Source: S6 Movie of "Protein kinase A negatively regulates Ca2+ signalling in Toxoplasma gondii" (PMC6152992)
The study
The authors switch off a protein kinase, PKAc1, in tachyzoites (the motile, host-cell-invading form of the parasite) and test how this affects the parasite's interaction with host cells. In the conditional knockdown line (PKAc1 cKD), the drug anhydrotetracycline (ATc) turns the gene off.

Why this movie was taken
It is part of a set of tests of host cell invasion. ATc-treated PKAc1 cKD tachyzoites were spun onto mouse embryonic fibroblasts expressing membrane-bound tdTomato, which marks host membranes; no parasite fluorescence is shown. Three stacked panels: top, tdTomato in a single optical section (greyscale); middle, tdTomato maximum projection (greyscale); bottom, transmitted light, showing parasite and host cell. Live confocal imaging, typically five z-planes covering 5 µm. The printed clock runs from 0.00 to 596.60 s. No scale bar is given.

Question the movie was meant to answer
How is host membrane signal distributed around the parasite over time, and what do the parasite and host cell do during filming?

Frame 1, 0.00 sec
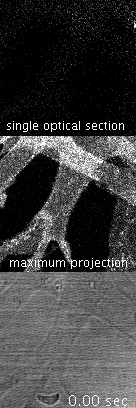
The system pairs a *Toxoplasma* tachyzoite with fibroblasts whose membranes carry tdTomato. In other work, a tachyzoite glides on an actin-myosin motor, secretes adhesins from its micronemes, attaches by its apical end and inserts a ring of RON proteins into the host membrane. It pulls itself through this moving junction in under a minute, while host membrane folds inward around it to form the parasitophorous vacuole. Calcium and cGMP signalling drive motility and secretion, and cAMP acting through PKA probably helps restrain them once the parasite is inside. With PKAc1 switched off, the experiment asks whether the parasite can still enter, whether host membrane encloses it, and whether it then stays put.

For now, no invasion is visible. One crescent-shaped tachyzoite lies beside the forked processes of a fibroblast, its curved form intact in transmitted light; contact with the host cannot be judged. The fibroblasts are thinly spread with cell-free gaps, and tdTomato is strongest along a band where cells probably overlap, stacking their membranes. The single section is almost empty, so it probably misses most of these flat cells, and its lack of signal around the parasite cannot yet show whether host membrane is absent there.

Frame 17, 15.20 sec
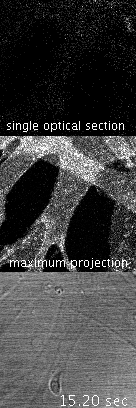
The tachyzoite is actively motile: it flips the direction of its curve, then swings from lying across the forked fibroblast process to standing along it by about 11 s, advancing less than roughly one body length toward the fork. Reversing curvature with reorientation fits a rigid, curved cell rolling on its long axis, as in helical gliding. The actin-myosin motor probably drives this by pulling surface adhesins rearward; passive tumbling of a loosely attached cell is less likely, but these frames cannot exclude it. Loss of PKAc1 has evidently not paralysed the parasite, though without a control this says nothing about whether motility is heightened.

The tachyzoite stays whole, with no constriction of the kind a moving junction makes, and tdTomato shows no new ring or infolding at the fork, so invasion has not visibly begun. A compact tdTomato-bright body away from the parasite enters the single section, then fades, probably a host membrane bleb or fragment leaving that plane.

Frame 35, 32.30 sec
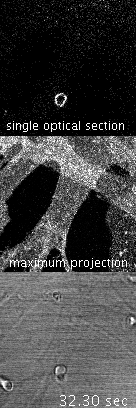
The tachyzoite is now invading, driving apical end first into the fibroblast process while host membrane closes around its front. A small tdTomato ring appears by 19 s in a section that was empty there, widens quickly to about 23 s, then changes little. In transmitted light, a waist appears by about 21 s, separating a rounded, refractile front from a darker rear that keeps shrinking. The ring matches the front part, while the rear has little tdTomato, as expected if host plasma membrane folds inward into a nascent vacuole and the rear remains outside.

The waist is probably the moving junction, through which the actin-myosin motor pulls the parasite; RON proteins are not labelled. Loss of PKAc1 therefore has not blocked penetration, and the earlier movement now looks more like active gliding. Some rear still protrudes at 32 s, so entry is incomplete and vacuole sealing is untested. Other tachyzoites arrive nearby.

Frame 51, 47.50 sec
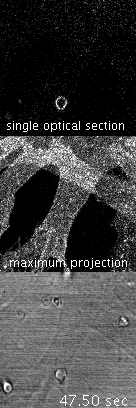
The tachyzoite is almost inside, but the last part of entry is slow. In transmitted light its dark rear shrinks from a broad stub to a small point below the rounded front, about 28 s after the first tdTomato ring, still within the usual sub-minute entry. The ring keeps nearly the same size, so host membrane probably still wraps the part already inside. It looks thinner and fainter, but slight refocusing could explain this, so membrane loss cannot be inferred. Its small shift is shared by the host edges and another parasite, so it is field drift. The next step would be for the junction to close behind the parasite and pinch the vacuole off; neither is visible yet.

A second tachyzoite nearby repeatedly switches between elongated and compact, bright profiles without gaining a tdTomato ring, probably tipping upright and turning while attached. Fibroblast margins bordering the gaps also change outline, so the host cells keep remodelling their edges during invasion.

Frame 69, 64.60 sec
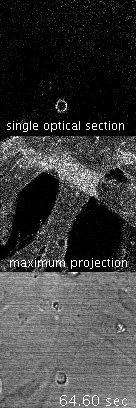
The tachyzoite now appears to have completed entry, or very nearly so. In transmitted light its last rear point shortens through about 53 s and is lost by about 57 s, leaving a compact rounded profile that stays put. That is roughly 38 s after the first tdTomato ring. The ring remains continuous and at most slightly narrower, and by the end a small tdTomato-poor spot marks the same place in the projection. This fits an unlabelled parasite body displacing host material inside a membrane-lined vacuole.

Closure of the moving junction and pinching off of the vacuole would come next, but a rear turned out of focus would look similar, so sealing remains unproven. The parasite neither backs out nor moves through the host process, so PKAc1 loss has not caused immediate exit; the shared shift is still field drift.

Another tachyzoite keeps changing profile at the field edge, so it remains motile; the one beyond the gap stays compact without a ring.

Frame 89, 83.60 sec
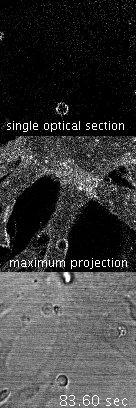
The tachyzoite stays in the fibroblast process, wrapped in host membrane, with no sign of exit about a minute after the first tdTomato ring. The ring keeps its size, and a matching ring emerges around the dark spot in the projection. In transmitted light the compact body becomes more evenly round and no rear stub returns, which strengthens the case for completed entry over a rear briefly out of focus. The ring lies in a section that misses the flat host cell, so the vacuole probably bulges above the thin process, with the parasite seen nearly end-on. The membrane-overlap band dims as the projected ring sharpens, so refocusing may contribute and membrane recruitment cannot be inferred. Sealing of the vacuole remains untested.

The host is still motile: the fibroblast margin across the neighbouring gap advances and gains a tdTomato-rich rim from about 72 s, probably a ruffle. Nothing links it to the invasion. Another elongated body, probably a tachyzoite, enters at the field edge.

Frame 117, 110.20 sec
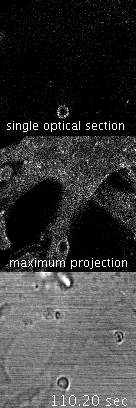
The tachyzoite stays lodged in the fibroblast process, about 90 s after the first tdTomato ring. The ring keeps its size in both the section and the projection, and the compact body shows no renewed waist or protruding rear. Host membrane therefore still surrounds the parasite. PKAc1 loss has not triggered exit so far, though sealing of the vacuole remains unresolved.

The larger change is among the host cells: two fibroblasts lose much of their overlap near the fork. The tdTomato-rich band narrows and fades, leaving one cell with a sharp margin against its dimmer neighbour, while the adjoining gap reaches further along that margin. My earlier refocusing explanation for the fading band now looks incomplete; probably one lamella is retracting. Thin strands crossing gaps may be retraction fibres. Nothing ties this to the parasite.

The ringless tachyzoite beyond the gap changes profile, so it is probably still turning in place. A second tdTomato ring appears at the opposite field edge by about 106 s, but could be another vacuole or a host membrane fold.

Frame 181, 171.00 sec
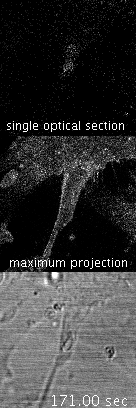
The host fibroblast abruptly collapses the process holding the parasite, and the parasite is swept toward the cell body. For about 145 s after its ring first appeared, the compact parasite stays in place. From about 133 s the tdTomato ring in the section narrows by more than a third and fades, while the parasite's transmitted-light profile keeps its size, so the vacuole is probably tilting or sinking out of that plane. A membrane strand across the adjoining gap also disappears. Then, from about 164 s, the parasite travels nearly two body lengths up the process in 8 s, turning from compact to elongated and followed without a break, so it is the same tachyzoite. Behind it the process thins into a taut strand, while its upper part swells. Retracting cytoplasm could carry it; renewed gliding would look similar at this speed.

Fine strands fringe the retreating margin, resembling retraction fibres. Adhesions probably failed under actomyosin tension; parasite-inflicted membrane damage is possible but untested. In companion films, hosts entered by ATc-treated PKAc1 cKD parasites likewise collapse, whereas an untreated cKD parasite's host keeps its outline, so coincidence is less likely. In the section, tdTomato still overlies the moving parasite at 167-171 s, but no distinct ring confirms that the vacuole survives. A small tdTomato fragment remains near the parasite's former site. The parasite shows no clear exit.

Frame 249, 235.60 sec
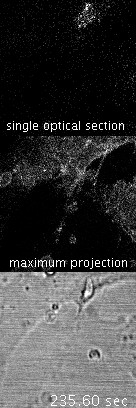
The tachyzoite breaks through the side of the collapsing process and projects beside it with little host membrane around it. By 179 s one end juts from the flank. By 182-190 s the oval body lies outside the process's tdTomato outline, held at one end beside a bright tdTomato spot at the process root. At 192 s it swings outward within 2 s, then by about 201-205 s is drawn back and appears compact and bright. Over the exposed body tdTomato is at most patchy and far weaker than on the tether, unlike the complete ring after entry, so at least part of the parasite has left its wrapping. Motility restarting without PKAc1 fits the abrupt swings; tension in the retracting host could also swing a passive, tethered parasite. In other work, PKAc1 stops motility after entry by limiting calcium [PMC8809380], but calcium is not reported here.

The host keeps collapsing. Cytoplasm drains toward the cell body: by about 176-194 s the process is a narrow tether with a tdTomato-ringed bulb at its far end, and by 224-236 s it is broken beads. The tdTomato loop seen from 177 s outlines the swollen process root, not a vacuole. A gap opens there, leaving a strand like a retraction fibre. Stationary debris rules out field drift. By 228-236 s the parasite lies lengthwise in the host's tapered margin with tdTomato overlapping it again, so full release is not shown.

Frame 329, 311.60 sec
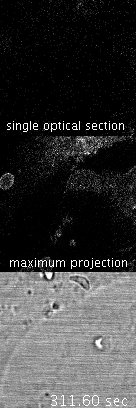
The infected fibroblast draws the tachyzoite to its retreating edge, and about 20 s later a tachyzoite reappears there without wrapping. The parasite moves with the retracting margin and its tdTomato patch, looks compact and bright at 243-255 s, and is lost against the field edge by about 258 s. The tdTomato patch fades almost completely from the section by about 285 s. Between 279 and 285 s a clear crescent comes into view at the same place, then swings between steep and oblique with no ring in either tdTomato view. A second bright body, probably another tachyzoite, stays about two body lengths away throughout, so it is not the reappearing crescent. The crescent is therefore probably the first invader, already partly exposed earlier and now motile again, as expected if PKAc1 normally restrains motility after entry. The tracking gap at the field edge keeps its identity unproven.

The neighbouring fibroblast spreads a lamella into the vacated space, touching the retracting cell by about 247-262 s. A strand across the gap is lost by about 274 s, and the contact thins and largely parts by 312 s. The tether's beads stay put, probably as shed host membrane. The granular body in the gap shifts back and forth, still ringless.

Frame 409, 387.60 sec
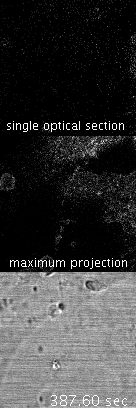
Two tachyzoites are now active at the margin of the collapsed fibroblast, both without a tdTomato ring. The exposed crescent, probably the first invader, repeatedly swings between steep and oblique, reverses its curve, and ends shortened as if turning toward end-on. The second, until now a bright body at the field edge, comes into focus as a clear crescent by about 334-340 s and is mostly out of view again by 388 s. The two stay about two body lengths apart and do not cross, so they can be told apart through this interval. The swings suggest continued motor-driven turning with little net gliding. Motile, unwrapped parasites fit the proposed failure to stay quiet, although the second may never have entered a cell. Neither visibly re-invades.

The refractile body beyond the gap wanders about two body lengths across it, becoming small and granular. My earlier identification of it as a tachyzoite is now less secure; a loosely attached upright parasite or drifting debris could look similar.

The neighbouring fibroblast broadens its lamella into the gap, and tdTomato rises into the section at its far side, probably through ruffling or thickening. The shed membrane beads stay put.

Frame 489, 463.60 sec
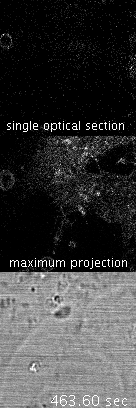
The exposed tachyzoite glides to the neighbouring fibroblast and apparently invades its new lamella. It leaves the collapsed cell's margin at 399 s and arrives by 405 s, about 1.5 body lengths away, or roughly 1.5-2 µm/s if the parasite is 7 µm long. Debris that it meets at 405 s shifts toward its rear and stays displaced by 408 s, probably dragged back by its motile surface. Host tdTomato brightens beside it at 408 s, starts to loop around it by 410-412 s and surrounds it by 414 s in the projection. The parasite shortens from an oblique rod with tdTomato trailing to one side into a compact oval within a rounder ring by 425-437 s. This suggests entry, although the moving junction cannot be picked out. The other crescent remains at the edge as this one leaves, so the second invader is the crescent that reappeared at the collapsed host, and probably the first invader. Escape and re-entry without PKAc1 is thus likely, though the earlier tracking gap prevents certainty.

After 437 s the ring fades into the surrounding host signal while the parasite stays put, darker and blurred. The vacuole may be sinking or leaving focus, so membrane loss cannot be inferred.

This host has not collapsed; its lamella widens and bridges the gap to the adjacent fibroblast. The granular body still wanders, ringless. At the opposite edge, a persistent ring enters the section, possibly another vacuole.

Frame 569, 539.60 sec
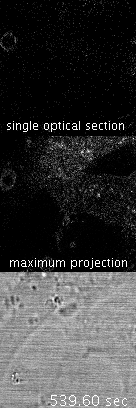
The second invader stays inside the new lamella, which tolerates it over these 76 s. The dark oval shifts by less than its own length by about 490 s, then holds its place and grows fainter. A faint tdTomato ring still matches it at 475 s, then cannot be told from the surrounding host signal, so a lasting vacuole is likely but its sealing is untested. It does not exit, and this host does not collapse as the first did, so neither outcome follows promptly and invariably from entry without PKAc1. The first parasite stayed quiet for even longer before its host retracted, however.

The host cells are still remodelling: a fine bridge across the gap is lost by 475 s, and a looped membrane fragment there leaves by 490 s. The gap becomes a smooth wedge while the main lamella persists.

The persistent edge ring has no clear parasite beneath it, so my vacuole suggestion weakens; a host bleb fits at least as well. The granular body drifts further, still ringless, probably debris or a loose parasite.

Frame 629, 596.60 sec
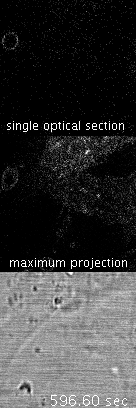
The second invader shows no exit before filming ends, about three minutes after the tdTomato loop first enclosed it. Its dark oval keeps its place in the new lamella until about 578 s, then fades to a smudge by 597 s, with no crescent emerging beside it. The parasite has probably tilted or left focus inside the host, but without a distinct tdTomato ring its vacuole cannot be assessed. This host stays spread; only a thin membrane process at its lower margin lengthens, thickens and thins, as expected of normal edge remodelling.

The granular body regains dark contrast and alternates between arched and compact profiles while shifting slightly. A loosely attached tachyzoite again becomes plausible, weakening my debris reading, but it never gains a ring.

Overall, without PKAc1 tachyzoites still move, enter and become wrapped in host membrane. The first host then collapses and the parasite pushes out of the collapsing process, probably to glide off and enter a second cell. Companion films support a link with PKAc1: hosts collapse after entry by ATc-treated PKAc1 cKD parasites, but keep their outline after entry by untreated cKD or ATc-treated parental parasites. The second host's survival here shows that collapse need not follow within three minutes.

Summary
Tachyzoites enter cells by actin-myosin motility, folding host plasma membrane into a vacuole around themselves. In other work, PKAc1 shuts motility down after entry by limiting calcium [PMC8809380]. Here, a PKAc1-depleted tachyzoite reorients beside a fibroblast process (0-15 s). A tdTomato ring forms around its front by 19 s, and a waist, probably the moving junction, appears by about 21 s. Its rear disappears by about 57 s, so entry takes roughly 38 s. The parasite stays compact and wrapped until about 163 s. The process then collapses, and the parasite moves nearly two body lengths toward the cell body by 171 s. At 179-200 s it projects from the side of the taut process with little tdTomato around it. The retracting margin draws it to the field edge by about 258 s. A ringless crescent, probably the same parasite, reappears there at 279-285 s and keeps turning. At 399-405 s it glides about 1.5 body lengths to a neighbouring fibroblast, and a tdTomato loop encloses it by 414 s. It shows no exit by 597 s, and that host stays spread.

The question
The movie answers most of this. Host membrane encloses the first parasite as a continuous ring from 19 s, of steady size until about 130 s. The ring then narrows by more than a third by 163 s while the parasite's profile does not, which fits the vacuole sinking from the section. During collapse tdTomato still overlies the parasite, but at 182-200 s its protruding body carries at most patchy signal, so it has lost part of its wrapping. Vacuole sealing is not tested. The parasite moves, enters, pauses, breaks partly out and probably re-invades; about 20 s of lost tracking at the field edge leaves identity unproven. This movie has no control, but companion films show host collapse after entry by ATc-treated PKAc1 cKD parasites, and intact host outlines after entry by untreated cKD or ATc-treated parental parasites. Bleaching or focus changes may weaken late rings.

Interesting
1. The first host collapses about 145 s after the ring appears, while loose debris stays put. Parasite-triggered membrane damage is the leading explanation, perhaps by the pore-forming protein PLP1, which causes host damage when microneme secretion is stimulated [PMC4223073]. In a companion film of ATc-treated PKAc1 cKD parasites lacking PLP1, the host keeps its outline for about 480 s, which fits this but is one case. Confidence in the collapse is high, in its cause moderate. Dye entry and host calcium would test it.

2. The first parasite remains quiet for roughly 105 s after entry, then moves only as the host collapses. Low potassium after host damage could restart motility, since high potassium suppresses it [PMC4223073]; or motility could resume first and cause the damage. The parasite's outward swing could also be passive. Confidence in the order is low. Combine parasite calcium reporters, membrane-integrity dyes and motor inhibition.

3. A tachyzoite probably escapes one host and enters another, which does not collapse within about three minutes. Host condition, incomplete knockdown or spent micronemes may explain the difference. Confidence in the second entry is moderate to high, in identity moderate. Label individual parasites, image a larger volume and follow many entries for longer.

